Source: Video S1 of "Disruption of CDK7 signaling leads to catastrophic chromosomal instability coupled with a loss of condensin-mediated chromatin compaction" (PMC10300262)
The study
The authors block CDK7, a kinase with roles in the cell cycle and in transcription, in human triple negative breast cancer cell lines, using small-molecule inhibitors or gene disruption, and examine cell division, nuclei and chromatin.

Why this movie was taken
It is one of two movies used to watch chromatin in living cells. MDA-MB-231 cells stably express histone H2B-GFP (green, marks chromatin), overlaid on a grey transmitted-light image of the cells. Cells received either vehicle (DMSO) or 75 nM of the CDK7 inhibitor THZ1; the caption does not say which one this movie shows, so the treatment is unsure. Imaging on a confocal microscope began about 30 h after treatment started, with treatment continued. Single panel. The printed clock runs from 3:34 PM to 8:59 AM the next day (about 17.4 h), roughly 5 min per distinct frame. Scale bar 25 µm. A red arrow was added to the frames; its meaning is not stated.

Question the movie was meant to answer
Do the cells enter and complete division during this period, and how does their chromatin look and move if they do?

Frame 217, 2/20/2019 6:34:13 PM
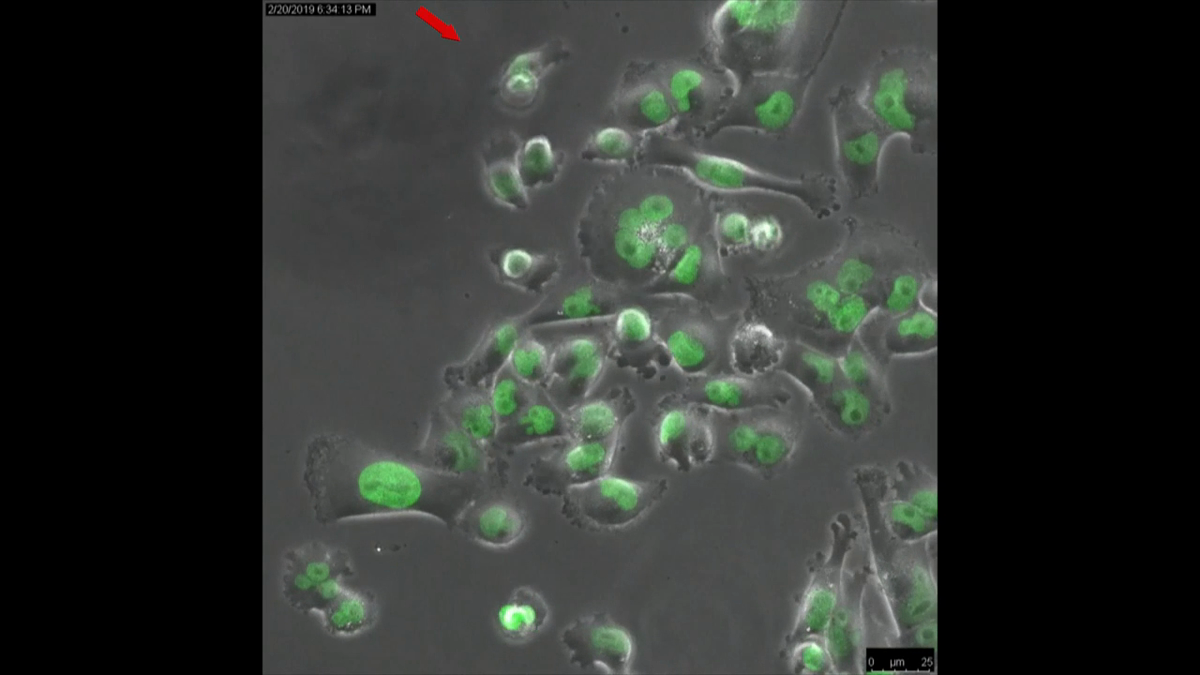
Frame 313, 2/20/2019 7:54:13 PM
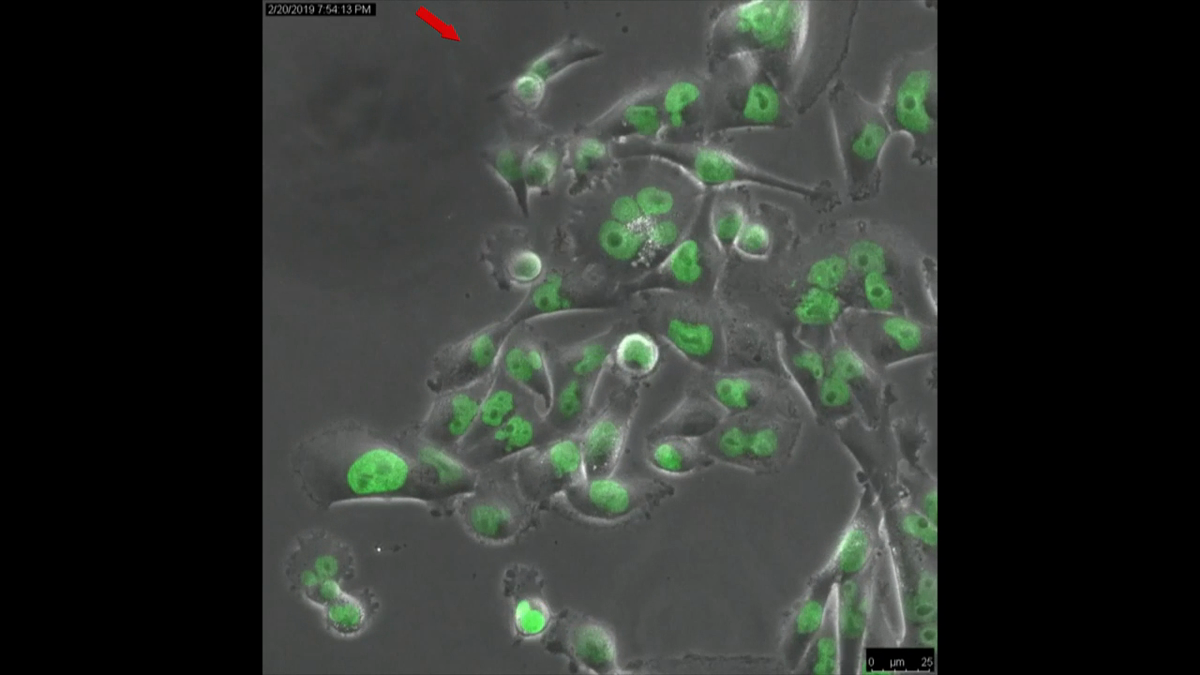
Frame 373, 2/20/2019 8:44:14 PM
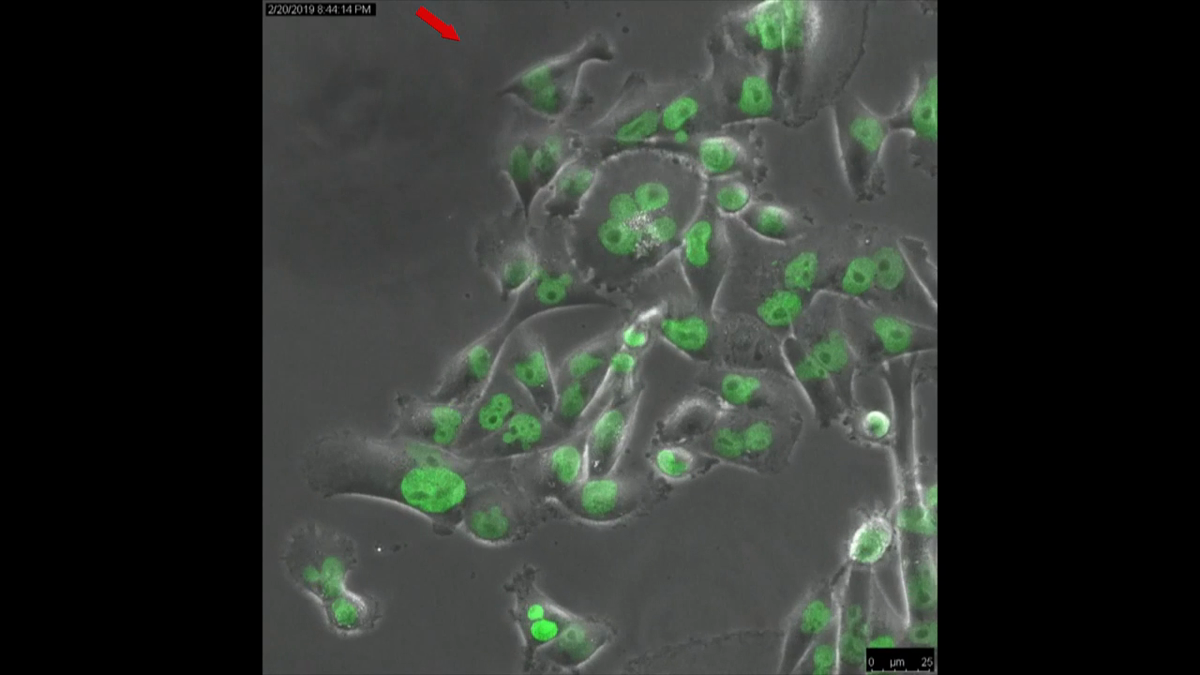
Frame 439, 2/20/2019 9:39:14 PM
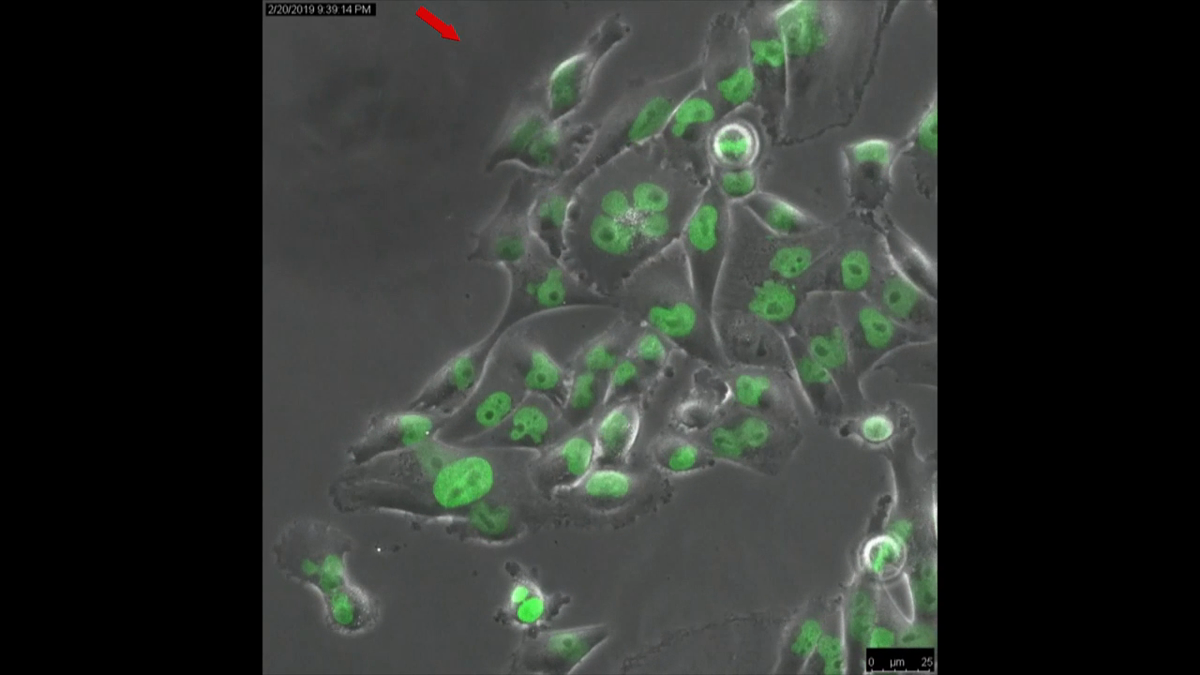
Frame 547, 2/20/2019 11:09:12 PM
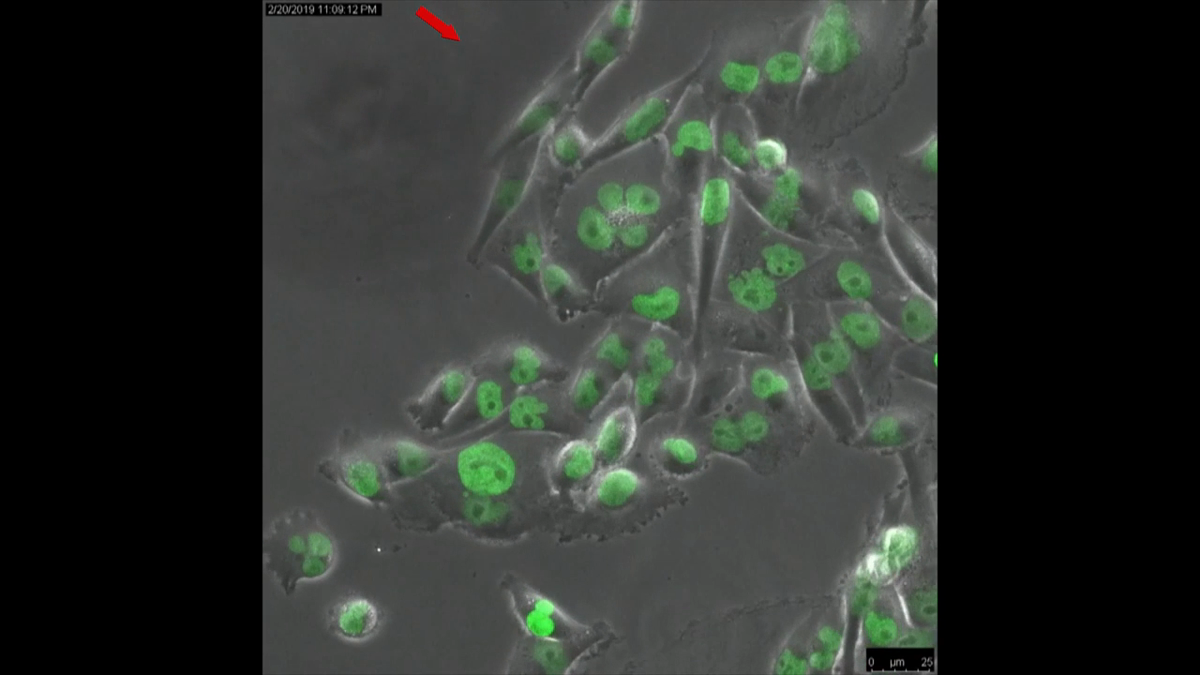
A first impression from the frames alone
An interphase nucleus draws out a tail that becomes a persistent nuclear bud or satellite, with no mitosis seen in between. Frames: while the cell is rounded (to about 5:30 PM) its nucleus looks compact. As it spreads at about 6:04-6:34 PM the H2B-GFP tapers into a tail. By 7:29-8:44 PM the tail is a small knob on a narrow neck, seen again at 9:39-11:09 PM. The knob is hard to see around 2-3:30 AM. From 3:59 AM a small round satellite sits beside what looks like the same nucleus until about 8:09 AM. No condensation or anaphase is seen in this cell in the sampled frames. Established: micronuclei usually arise from lagging chromosomes at mitosis, while interphase budding is less often followed live. Inference: spreading or squeezing may push chromatin out through a weak point in the lamina, and the bud may later rejoin or detach. A micronucleus already present and hidden during rounding is the main alternative. The notes do not mention this nucleus.

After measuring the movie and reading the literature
Nuclear bud in one cell probably predates spreading
In one breast cancer cell a small nuclear bud lasts for most of a 17-hour movie with no cell division, and because the nucleus already shows a bump before the cell spreads, spreading probably reshaped or uncovered the bud more than it created it.

The main caution comes first. My reading, that the bud existed before spreading, depends on a bump seen by eye in one nucleus. When I measured the same outline feature in other nuclei, 66% of 357 readings were just as irregular. The bump is real in the pixels, but nuclei here are often uneven, so it cannot prove that a discrete bud was present.

The tracking is solid. This one nucleus is visible in every five-minute image from frame 1 to 1237. It does not condense or divide, and its GFP signal in the section roughly doubles without halving. A tail and knob appear as the cell flattens at about 6 PM, and a small round satellite lies against the same nucleus hours later.

The reader's starting point needs correcting. While the cell is rounded, a second lobe is visible at frame 1 and a tapered bump in most frames up to 103. The bump moves from left to lower left, leaves the outline for about 40 minutes, and a tail then grows downwards. During the gap a brighter patch lies on the left, above the 90th percentile of controls in four of five readings, though two of 29 controls match it. A second nucleus in this movie loses a knob for over an hour and then shows one where a bright spot had been. In neither nucleus can one plane prove that the early and late bumps are the same. I put a pre-existing, reoriented and probably enlarged bud at 0.65, and a new outgrowth at 0.25.

From 571 to 823 the bud is one lobe beside a cleft, and it rounds off about an hour earlier than reported. The waist then deepens, but it never nears background and partly recovers by the last reading. Attached bud and touching micronucleus cannot be told apart. The bud is about as bright as the nucleus, which fits a lobe or bud better than a bleb, reported to hold about half the DNA density (abstract). Lamina weakness, rupture and squeezing are untested.

This is almost certainly the vehicle movie, so nothing follows about the drug. The paper counts micronuclei and misshapen nuclei in fixed cells, with a vehicle baseline, and uses the movies for mitoses and bridges. Lobed nuclei are common in this line, long-lived blebs are known, and 147 of 344 HeLa buds were reported to arise by interphase protrusion. What remains is one well-tracked example of an ordinary structure whose birth was not seen.

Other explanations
1. New outgrowth during spreading, by lamina weakness or by squeezing (the first reader's idea). For: the outline is nearly round at 109-151, the tail then grows from 163 to 217 as the cell flattens, no mitosis, and the early bump is not unusual against controls. Against: a bump by eye at frames 1-103 and a bright patch in the gap; GFP density near the nuclear level, unlike reported blebs. No lamin, import or rupture marker, so the mechanism is untested. About 0.25.
2. Cytoskeletal reshaping of a lobe into a narrow-necked bud. It overlaps with the best explanation and rival 1. For: a deep concavity and cleft at 571-823 and a deepening waist; vimentin sits in such concavities in this line (PMC11647624). Untested here.
3. A fully separate micronucleus all along. It is a version of the best explanation. For: round late satellite, saddle 0.62-0.81. Against: saddle near 1 and a broad connection at 199-541. Not excluded by the resolution.
4. Two cells confused. Against: every 5 min image followed. About 0.03.
5. Focus, compression or overlap. For: the red-subtracted signal is disturbed by bright halos, and overlap spoils segmentation at 865-973 and after 1201. Against: the knob persists for hours and travels with the nucleus. About 0.05.

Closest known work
Nearest opened: PMC2851613: HeLa H2B-GFP time-lapse, low hydroxyurea. 147 of 344 buds (43%) arose long after apparently normal mitosis by protrusion of the interphase nucleus; a few became micronuclei; buds had normal condensation. Same: live H2B-GFP, interphase bud. Differs: cell line, replication stress, birth seen in many. Left as new: only one further tracked example in MDA-MB-231, with its birth not seen.
PMC3206950 (opened): interphase budding through lamin B1 breaks coupled to cytoplasmic blebbing; HeLa needed detachment plus serum. Differs: minutes, lamin imaged.
PMC13761373 (opened): NLS-GFP tracking; blebs are plastic, often last to mitosis, 13.1 h in HT1080. Differs: other cell types.
PMC11647624 (opened): about 80% of MDA-MB-231 nuclei dysmorphic, about 20% lobulated. Same line; this shape is ordinary.
PMC7502055, PMC9968706 (abstracts only): micronuclei mostly persist or reincorporate in HeLa H2B-GFP. PMC11883270 (abstract only): blebs have about half the DNA density.

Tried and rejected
Outline radius as proof of an early bud: failed its control, 66% of 357 other-nucleus readings pass the same cut. Bright spot as proof of a hidden bud: supportive only, 2 of 29 controls match. Automatic bud area at 865-973 and after 1201: invalid, neighbours merge. Automatic bud census: over-counts merged neighbours, not used as a rate. Identity swap: rejected at 5 min steps. A second nucleus budding de novo at 571-583: it had a knob at 361-409. A third nucleus at (525,358): already lobed, not a clean birth.

